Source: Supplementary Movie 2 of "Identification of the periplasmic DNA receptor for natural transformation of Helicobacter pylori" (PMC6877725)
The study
The authors examine how the bacterium Helicobacter pylori takes up DNA from its surroundings during natural transformation, a process in which DNA must pass the outer membrane, the periplasm and the inner membrane. They test the part played by a protein called ComH, using mutant strains.

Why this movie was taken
It is one of three live movies following fluorescent DNA in different strains (wild type, a comEC mutant, and a comH mutant expressing part of ComH). This one is the comEC mutant, which lacks the inner-membrane channel protein ComEC. The bacteria express GFP (green). Red is the added DNA, a 408 bp double-stranded fragment labelled with ATTO-550 according to the methods (the movie's description file says ATTO-488). Cells were incubated with the DNA for 7 min, washed, covered with low-melting agarose and imaged live by confocal microscopy (60x objective) at 37 °C. The methods give 3 h of observation; the file has 13 frames in a single panel, with no printed clock or scale bar, and the frame interval is not stated.

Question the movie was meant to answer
In cells without ComEC, where is the labelled DNA relative to the bacteria, and does its position or amount change over time?

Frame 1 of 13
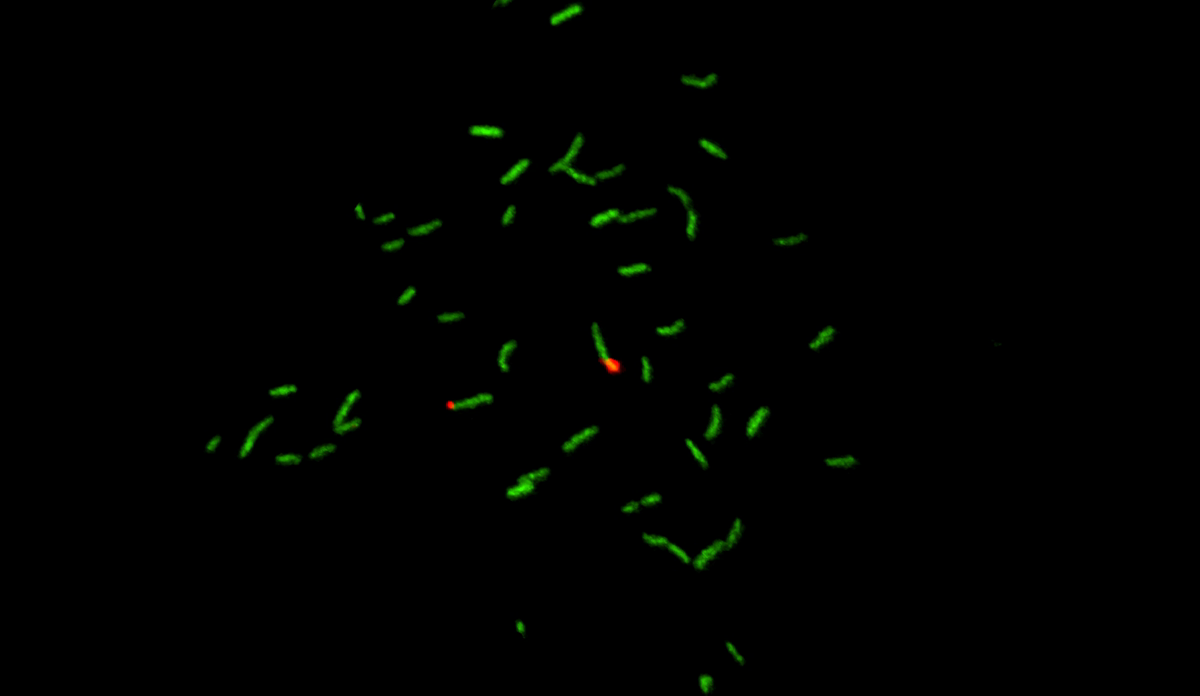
These Helicobacter pylori cells are naturally competent, and two of them already hold the labelled DNA clearly at one pole after the 7 min exposure and wash. In other work on this species, the ComB machinery, related to type IV secretion systems, pulls double-stranded DNA across the outer membrane into the periplasm (PMC7366825). ComEC then passes a single strand through the inner membrane into the cytoplasm, where it can recombine with the chromosome. ComH binds incoming DNA in the periplasm and is thought to hand it to ComEC. These cells lack ComEC, so the movie probes whether DNA can still be captured and kept when the second step is blocked.

GFP fills the rod-shaped and curved cell bodies and so marks roughly where the cytoplasm is. Of about 45 cells, two carry obvious DNA. In one, a compact focus caps the very tip, mostly beyond the GFP; in the other, a larger, brighter deposit overlaps the end of the GFP and extends past it. A third cell, one arm of a V-shaped pair, has a faint DNA speck away from its poles, weak but above every remaining cell. Polar DNA just outside the cytoplasm fits a periplasmic store, but the periplasm is too thin to resolve here, so DNA stuck to the surface remains possible, especially for the large deposit. Most cells show no detectable DNA, so uptake or binding is probably uneven among them.

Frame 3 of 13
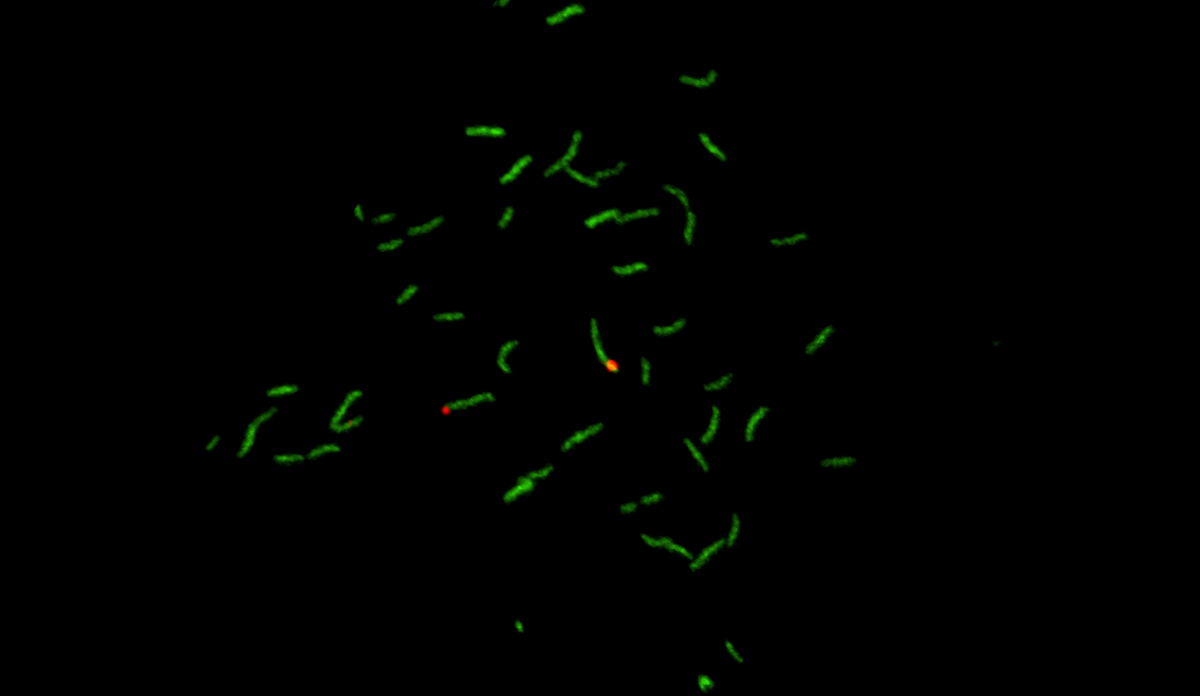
The cells are alive and growing, and the two cells with clear polar DNA keep it at the same poles. Many cells lengthen by roughly a tenth to a fifth without obvious new divisions, while GFP dims somewhat, probably from bleaching plus dilution by growth. The small focus moves outward with its elongating cell's tip and stays compact, so that DNA is held by the envelope or its surface and has not visibly spread into the cytoplasm. Its centre now sits up to about half a cell width past the GFP edge, farther than a thin periplasm predicts. Surface attachment is therefore a real alternative, unless the cytoplasm at the tip is too dim to see or the channels are misaligned.

The larger deposit loses nearly half its signal, mostly by the second frame, and its ragged edge fades. GFP now shows just past it, so this DNA lies over or beside the cell end rather than only capping it. Loosely attached DNA may have come off, though bleaching or a focus shift could contribute; overlap with GFP does not prove entry. The faint speck on one arm of the V-shaped pair is present in all three frames and strengthens, so this is probably a third cell holding a little DNA, away from its poles. Its position does not show whether that DNA has entered.

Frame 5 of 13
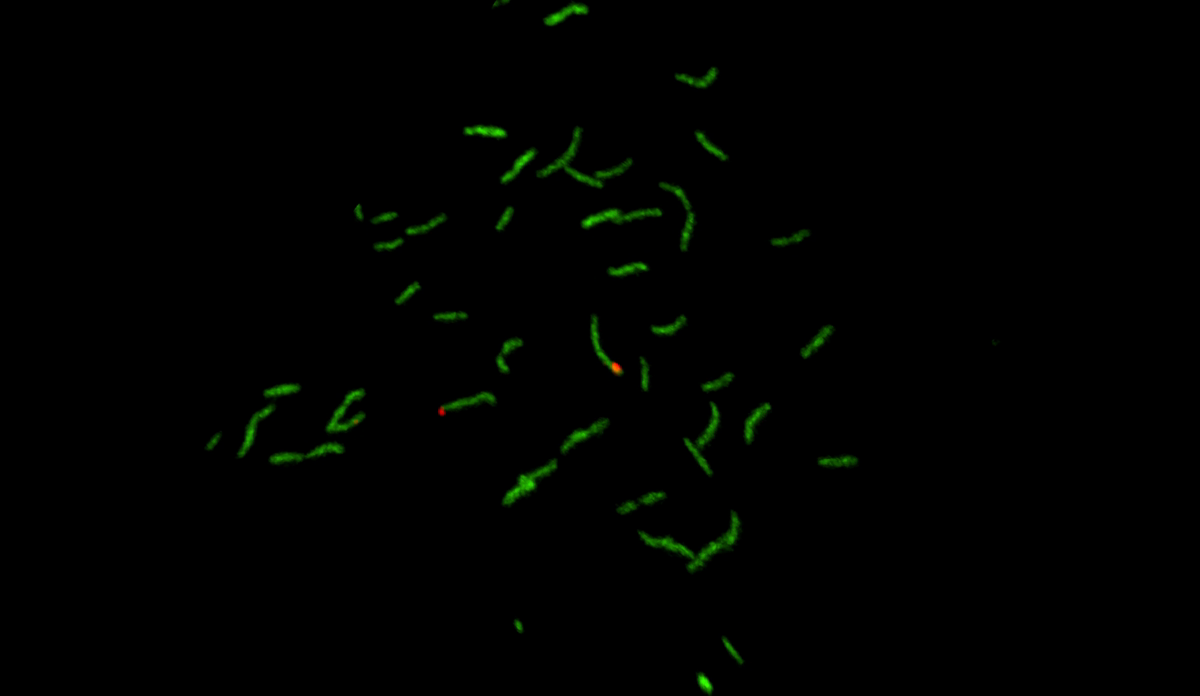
The cells keep growing and both cells with clear polar DNA retain it at the same poles, so losing ComEC does not prevent lasting polar retention. As these cells lengthen, each focus is carried outward with its pole. The larger deposit keeps roughly the same short distance from the GFP-marked cell end, as expected if the DNA is anchored to the envelope near a pole that itself grows little.

Both polar signals fall by about a third, but neither spreads along its cell. Bleaching or a slight focus change could explain this; slow DNA loss or compaction is also possible. Export into the cytoplasm is unlikely without ComEC, and no diffuse DNA signal appears there, though dispersed label might be too faint to see.

The speck on the V-shaped pair weakens in the middle frame, then is clear again on the same arm and still away from the poles. A signal that returns at much the same site is better explained by bound DNA moving slightly out of focus than by noise, so capture is not confined to poles. The C-shaped cell and the other arm of the V-shaped pair narrow near their middles, possibly early division constrictions, but no separation is clear.

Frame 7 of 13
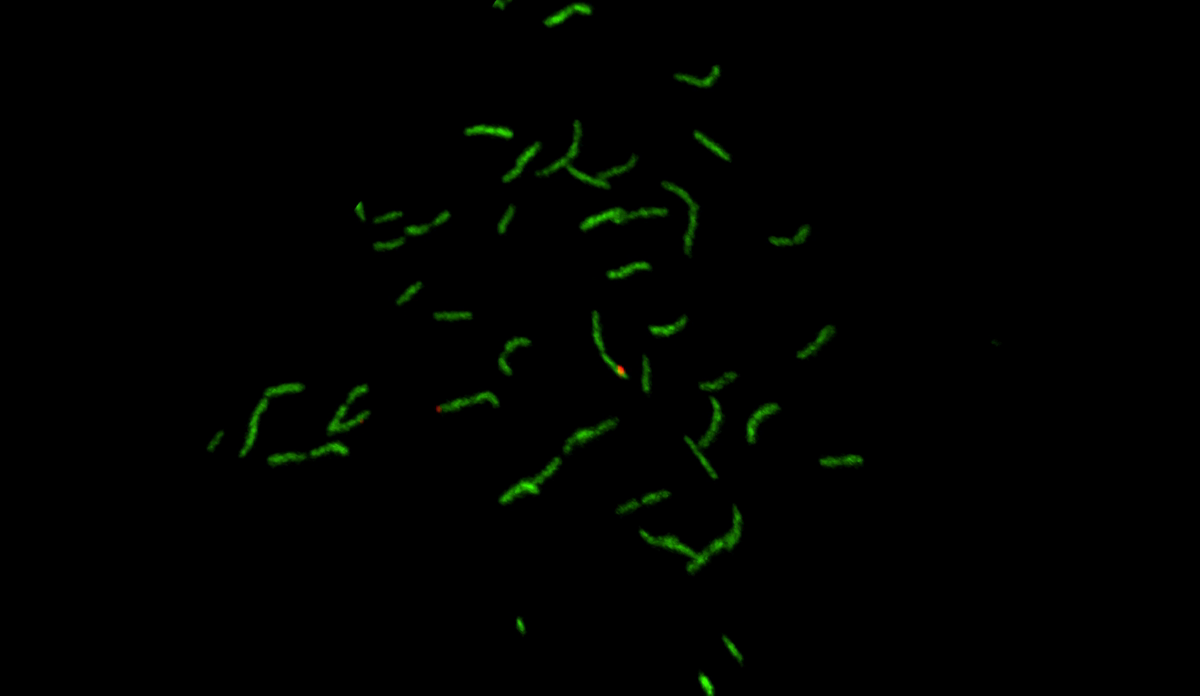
The cells lacking ComEC are now moving from elongation toward division, while the DNA stays where it was captured. Several rods develop or deepen gaps or narrowings in GFP near mid-length, including one arm of the V-shaped pair and the DNA-bearing cell with the larger deposit. A closing septum would squeeze the cytoplasm this way, although separation is not proven. Another cell kinks sharply, perhaps at a division site.

The larger deposit remains compact beside the same pole, having lost about a third of its signal, so if that cell divides, one daughter would probably inherit it all. The small focus also keeps its polar position but loses almost two thirds of its signal. GFP brightness does not fall in parallel, so general defocus is a weaker explanation; label bleaching, local defocus or DNA loss remain possible.

The third DNA signal, on the other arm of the V-shaped pair, persists in every frame of this interval and lies at the cell's flank, partly outside the GFP. That position fits DNA on or in the envelope, as at the poles, and no DNA signal spreads through any cytoplasm.

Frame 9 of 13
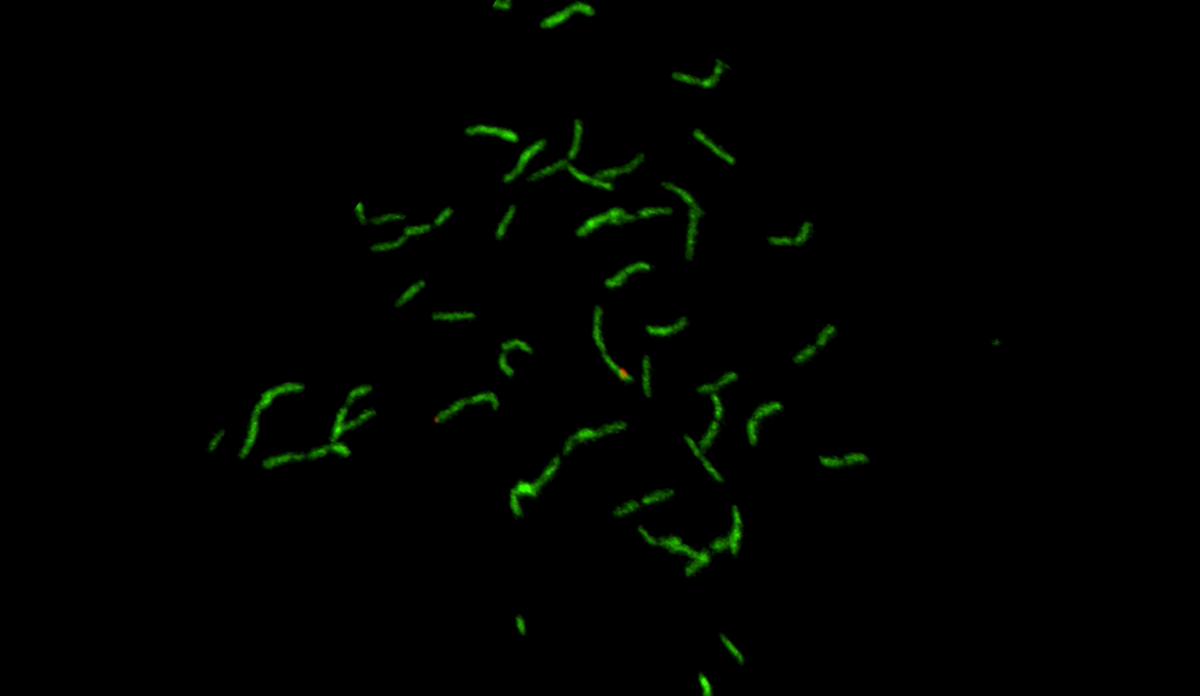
Division is spreading through the population, while the polar DNA stays at its poles. Clear GFP gaps now cut two more rods near mid-length, one straight and one curved, so their cytoplasms are probably separated by septa even though the halves remain end to end. In a crowded pair, one long rod that was slightly narrowed near its middle folds sharply there, its outer half swinging through a large angle within the last frame. Growing cells confined under agarose probably build up bending stress that is released when a division site gives way.

The larger deposit's cell still narrows at mid-length but has not visibly separated. Its DNA remains just short of the same GFP-marked end and loses about a third of its signal, all in the last frame. The small focus is reduced to a tip speck that almost vanishes, then partly recovers, so some of its change is detection or focus rather than steady DNA loss. Neither signal spreads inward. The flank signal on the V-shaped pair fades and is no longer detectable by the end of the interval, with no rise in DNA signal elsewhere in that cell; release, bleaching or a focus change could explain this. Persistent polar DNA without ComEC still fits retention outside the cytoplasm.

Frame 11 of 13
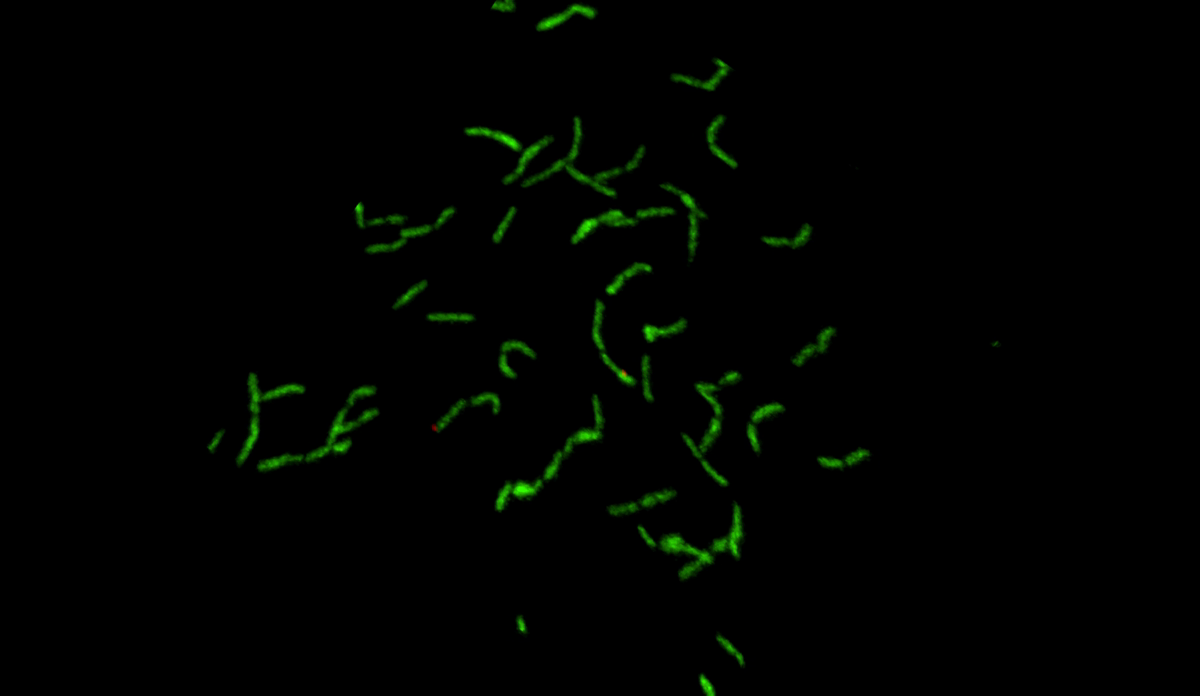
The DNA is now being partitioned by cell division: each cell with polar DNA has a GFP gap near mid-length, and the DNA stays entirely in the outer half. In the small-focus cell the gap opens in frame 10 and widens; in the other, the long-standing narrowing becomes a break. One future daughter would therefore receive all the detectable DNA, as expected if it is held at an envelope site away from the new septum. Cytoplasmic separation is likely, but complete envelope separation cannot be seen.

Elsewhere, growing cells buckle and shift. Two separate rods that had grown tip to tip into an arch slip past each other by frame 10 and form a T, so here a cell contact gave way rather than a division site. In the last frame a chain's end arm folds sharply where its GFP was already narrowed, as release at a division site would do, and one end of the curved cell beside the larger-deposit cell swings round. A straight rod instead bends over both frames, perhaps before its own division.

The larger deposit loses nearly two thirds of its signal and becomes a spot at its cell's edge, and the cell end extends farther past it, so this DNA is not moving with the tip. The small focus persists just beyond the GFP, slightly broader but dim, which argues against its steady loss. Neither shows entry into the cytoplasm.

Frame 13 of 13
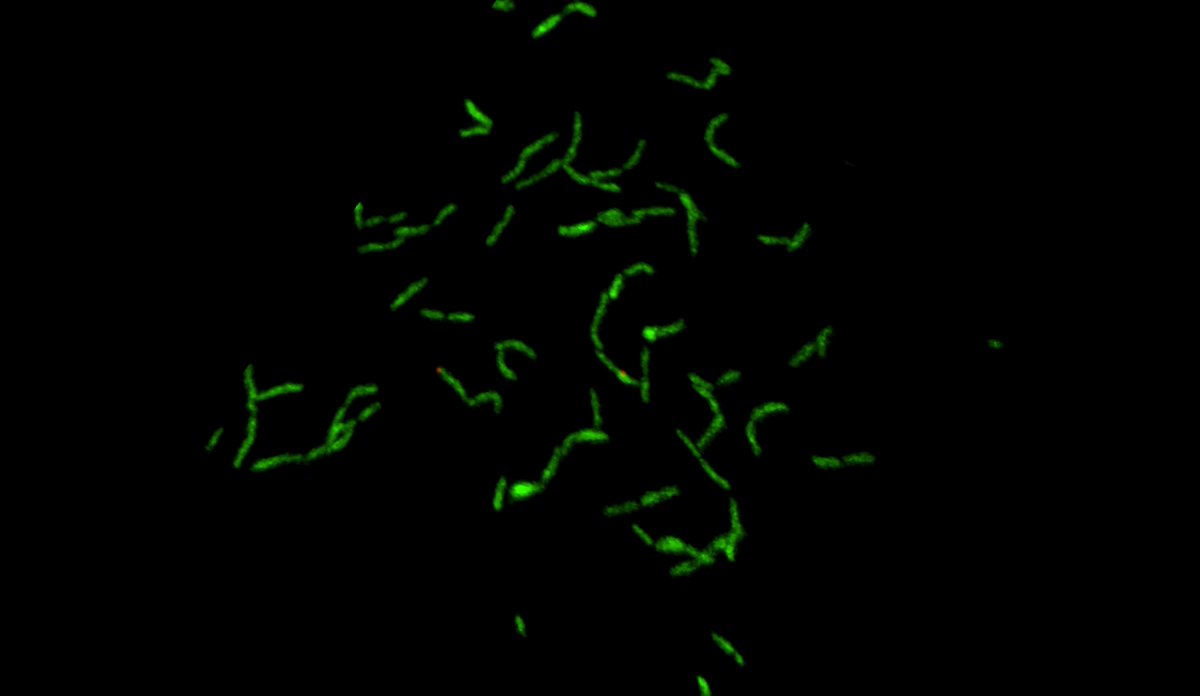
The small focus stays fixed to its pole even when that pole is swung through a large angle. The DNA-bearing half pivots by about 80 degrees at the division site, mostly by frame 12, and its focus travels with the tip, so the DNA must be attached to the envelope or held within it. This focus almost fades out mid-swing, then returns compact at the GFP edge with about its earlier signal, so its dimming reflects tilt or focus more than loss.

The larger deposit behaves differently. It barely moves and changes little in signal, while the end of its cell grows past it and touches a neighbour. It therefore now lies clearly inward of the pole, at the cell's edge, with no spread toward the other half. DNA on growing sidewall, or partly stuck to the substrate, would behave this way. Elsewhere division continues: a straight rod splits its GFP in two, the curved cell above the larger-deposit cell also gains a gap, and an arched rod snaps into a V within the last frame.

Throughout the movie, these cells without ComEC hold DNA at or near cell ends with no visible cytoplasmic entry. That fits periplasmic storage, but only two clear long-lasting examples exist and surface binding is not excluded.

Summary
In other work on *H. pylori*, ComB brings double-stranded DNA into the periplasm, ComH binds it there, and ComEC passes one strand into the cytoplasm (PMC7366825). Without ComEC, these cells should stall after the first step. The frame interval is not given; if 13 frames span 3 h, each is about 15 min. Many isolated cells roughly double in length over the movie, which fits that span and a 2.6 to 2.8 h generation time reported for this species (PMC10046745).

In frame 1 (0 h), two of about 45 cells hold clear DNA deposits at one pole, and a third has a faint speck on its flank. The larger deposit shrinks steeply by frame 2, probably as loosely bound DNA comes off. GFP narrowings appear by frame 5 (about 1 h) and clear gaps spread by frame 9 (about 2 h), so the cells grow and probably divide. The flank speck is present through frame 8 and gone by frame 9. By frame 11 (about 2.5 h) both cells with polar DNA have mid-length gaps, with the DNA confined to one half. By frame 13 (about 3 h) the half carrying the small focus has swung by about 80 degrees, and the DNA has travelled with its tip.

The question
The movie answers this partly. Labelled DNA stays as compact foci at or near one end of two cells in every frame, without visible spread along the GFP-filled cytoplasm. The small focus sits at or beyond the GFP edge, as expected for DNA in or on the envelope; at up to half a cell width beyond, it may be on the surface. The larger deposit overlaps GFP, which does not prove entry.

The small focus keeps its place at the tip, whereas the larger deposit ends up farther from its pole. The larger deposit loses over 90% of its signal and the small focus about 80%, with a partial recovery and little net change after frame 11. In the wild-type movie, persistent cell-free DNA clumps mostly keep half or more of their signal, so bleaching alone is a weak explanation if the imaging matched. DNA loss, focus and tilt cannot be separated. Most wild-type cells and over half of those with partial ComH carry DNA signal at the start, against two or three of about 45 here, but each strain has one field and the loading may differ. Few cells and limited resolution leave periplasmic and surface DNA indistinguishable.

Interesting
One-sided inheritance: in frames 11 and 13 all detectable DNA lies in one half of each dividing cell. One daughter may keep the transforming DNA. I am fairly sure of the pattern but have only two cells. Lineage tracking with a membrane dye, in many cells, would test it.

Deposit-to-tip spacing: the GFP tip extends progressively past the larger deposit, and the gap roughly triples over the movie while the deposit hardly moves after frame 8. The DNA may sit on growing sidewall, or stick partly to the substrate. The spacing is clear, the cause is a guess. Pulse-labelled cell wall, with DNase added outside the cells, could separate wall growth from external sticking.

Sudden pivoting: rods fold where their GFP was already narrowed, as in the crowded rod of frame 9, and an arched rod becomes a V by frame 13. Release of bending stress as the envelope splits unevenly is plausible. Not every rearrangement is division: the T in frame 10 forms when two separate rods slip past each other. The folding is clear, the cause is a guess. Faster imaging with membrane dye, softer agarose and mutants in septum-splitting enzymes would test it.

